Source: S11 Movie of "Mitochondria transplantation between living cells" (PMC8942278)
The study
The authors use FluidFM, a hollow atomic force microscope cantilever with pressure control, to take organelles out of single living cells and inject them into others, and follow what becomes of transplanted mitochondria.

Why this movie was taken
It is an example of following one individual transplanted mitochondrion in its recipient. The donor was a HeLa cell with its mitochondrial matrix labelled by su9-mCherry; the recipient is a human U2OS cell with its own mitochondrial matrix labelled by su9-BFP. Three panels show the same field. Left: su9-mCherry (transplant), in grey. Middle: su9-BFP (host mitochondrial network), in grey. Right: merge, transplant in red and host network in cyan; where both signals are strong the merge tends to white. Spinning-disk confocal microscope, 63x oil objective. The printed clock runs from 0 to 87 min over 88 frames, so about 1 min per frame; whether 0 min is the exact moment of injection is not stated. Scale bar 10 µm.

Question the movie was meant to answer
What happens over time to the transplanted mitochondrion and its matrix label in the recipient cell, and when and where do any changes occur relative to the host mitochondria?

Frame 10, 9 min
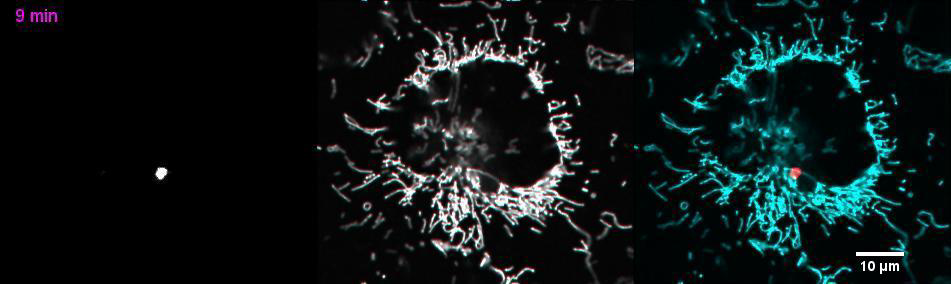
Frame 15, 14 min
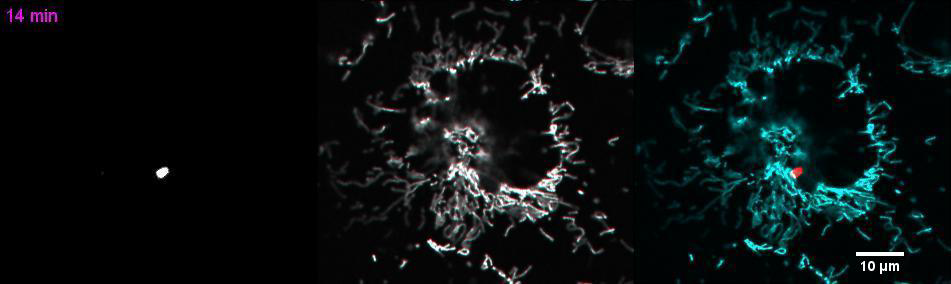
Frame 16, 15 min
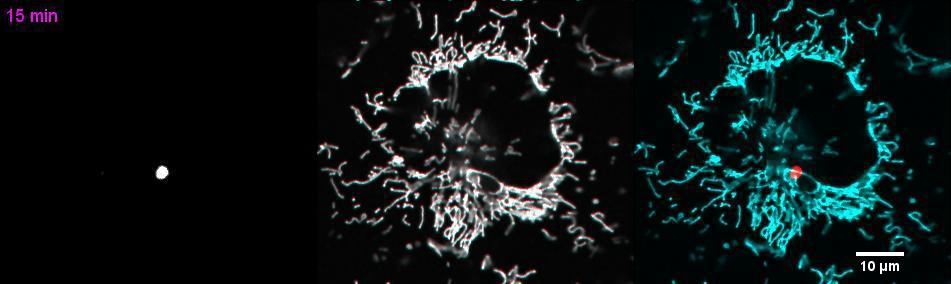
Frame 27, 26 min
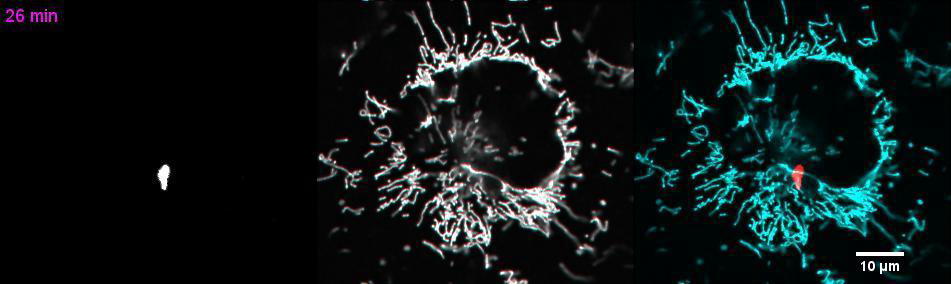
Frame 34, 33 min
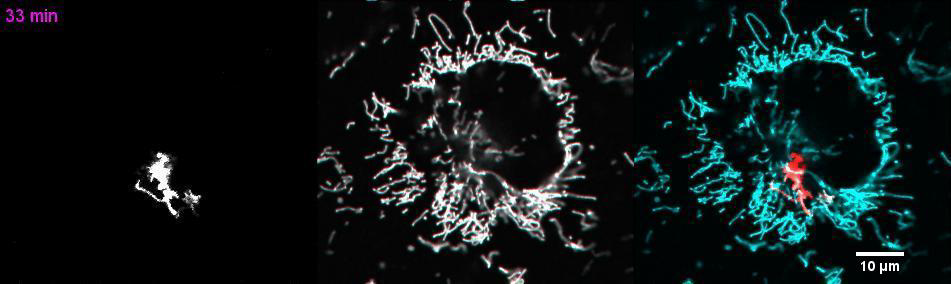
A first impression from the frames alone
A round, unmoving donor becomes deformable within a minute, several minutes before visible transfer. Seen: the sphere becomes a tadpole between 22 and 23 min while nearby host tubules stay in focus, and by 27 min it also extends toward the nucleus. Established geometry: a sphere has the least surface for its volume, so turning it into thin tubules needs lost matrix volume, released membrane folds or added membrane. Inference: the donor may first de-swell and become slack, allowing motors or neighbours to pull it, and this may be a step toward fusion. Undetected earlier membrane joining is another option.

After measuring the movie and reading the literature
Transplanted mitochondrion sprouts a tail as fusion probably begins
In one cell, a compact transplanted mitochondrion held still and then grew a short tail within one minute where host mitochondria lay beside it; the authors already date the first fusion to that minute, and nothing measurable shows that it deflated beforehand.

All of this concerns 1 donor in 1 cell. What would decide the mechanism (unsaturated 3D volume, an outer-membrane marker, motor or osmotic perturbation) cannot be tested with these data, and no other movie opened can repeat it.

The event is real. At 16-22 min the donor is a compact oval of 131 ± 3 px; one frame later it is 190 px, with a one-sided tail about 1.3 µm long. Host sharpness and background speckle do not jump, and real defocus earlier makes a larger blob, not a tail. By 27 min it is bent with a second lobe; by 29 min it branches. Corrected for field shift, it moved about 1.4 µm in the first 10 min and then held still.

De-swelling is not supported. The footprint is flat until 22 min, and the body measures 116, 131 and 118 px at 22, 23 and 24 min. Outline volume rises. Saturation means a real loss is not excluded. Nor does the geometry require it: a thin tail needs little membrane, and fusion supplies membrane.

What changes with the tail is the host signal beside it. BFP at the future tail site rises at 22 min, as it does in 6.0% of 481 control placements. BFP in the lower donor and tail then becomes smooth, a drop matched by 1.2% of controls and strongest when the movie is split at 22-23 min. The mCherry-rich lobe at 27 min has no BFP rise, so this is not bleed-through. I infer joining at the lower pole, at about 65%.

Several results go against that. Smoothing starts before the tail and is not kept after 29 min; BFP there falls rather than fills; donor-core BFP has no step; outline overlap reaches only the 82nd-90th percentile; label is not visibly carried into host tubules until 28-29 min; the 27 min lobe is BFP-free. Controls overlap and the region was picked afterwards. A pulled but unfused donor, as motors do to ordinary mitochondria, remains at about 20%.

The source paper shows this tailed donor at 23 min in Fig 3L, names 23 min as initial fusion, and states for HEKa cells that spheres became tubules only with fusion. S5, S7, S9, S11 and S12 Figs do not follow transplant shape by the minute.

Conclusion: observation confirmed, pre-fusion softening unsupported, most likely the fusion onset already reported. What is left is an undescribed 5-6 min lag in one cell.

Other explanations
(a) Motors or a neighbour pull a tubule out of an unfused donor without prior matrix loss: about 20%. For: no visible mCherry spread for 5-6 min; BFP-free lobe at 27 min; force-driven body-tail tubules are documented in other mitochondria, including U2OS (PMC10998583). Against: BFP rise and smoothing at the tail site. A thin tube needs little volume, so the unchanged body does not exclude it.
(b) De-swelling to slackness, then pulling (the first reader's idea): about 8%. Against: footprint constant at 16-22 min and not smaller at 23; outline volume rises from 939 to 1374 px³. Saturation keeps both from being decisive.
(c) Outer membranes join first, matrix later: about 5% as a separate case; invisible with two matrix labels.
(d) Focus, gain or splice artefact: under 2%.

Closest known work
Nearest: PMC8942278 (source; passages opened): same cell and 23 min event, read as fusion. Left as new: only the description of 23-29 min (tail first, visible spread 5-6 min later) in 1 cell.
PMC10998583 (passages opened): force-driven tails on round mitochondrial bodies; endogenous, not transplants.
PMC12211560 (passages opened): model in which cristae area elongates a sphere, long tubules needing fusion or lipid transfer; no transplants.
PMC5762872 (passages opened): tubules become spheroids after uncoupling without fission or fusion; opposite direction.
PMC13627768 (passages opened): review of pearling, often reversible; connected tubules, not isolated transplants.
PMC13655360 (passages opened): review of transplant fates, cites the source for rapid fusion.
PMC7478960 (abstract only): KIF5B-driven tubulation.

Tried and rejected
Volume and surface from outlines: saturation makes them unreliable, and they move opposite to de-swelling. Merge red as an unsaturated copy: core mean about 219-237 throughout, also clipped. Donor-core BFP: no step at 23 min. Outline-BFP shift test: 82nd-90th percentile at 23-28 min; it does reach 99.7 at 39 min, when label visibly fills host tubules, so it can detect overlap. Dim mCherry around the donor: baseline 6-22 px, 26-28 at 25-26 min, 54 at 27, 83 at 28, 237 at 30; values before 27 min may be compression blocks. First version said BFP at the pole peaks at 22 min: true for the tail pixels, not for the larger region.

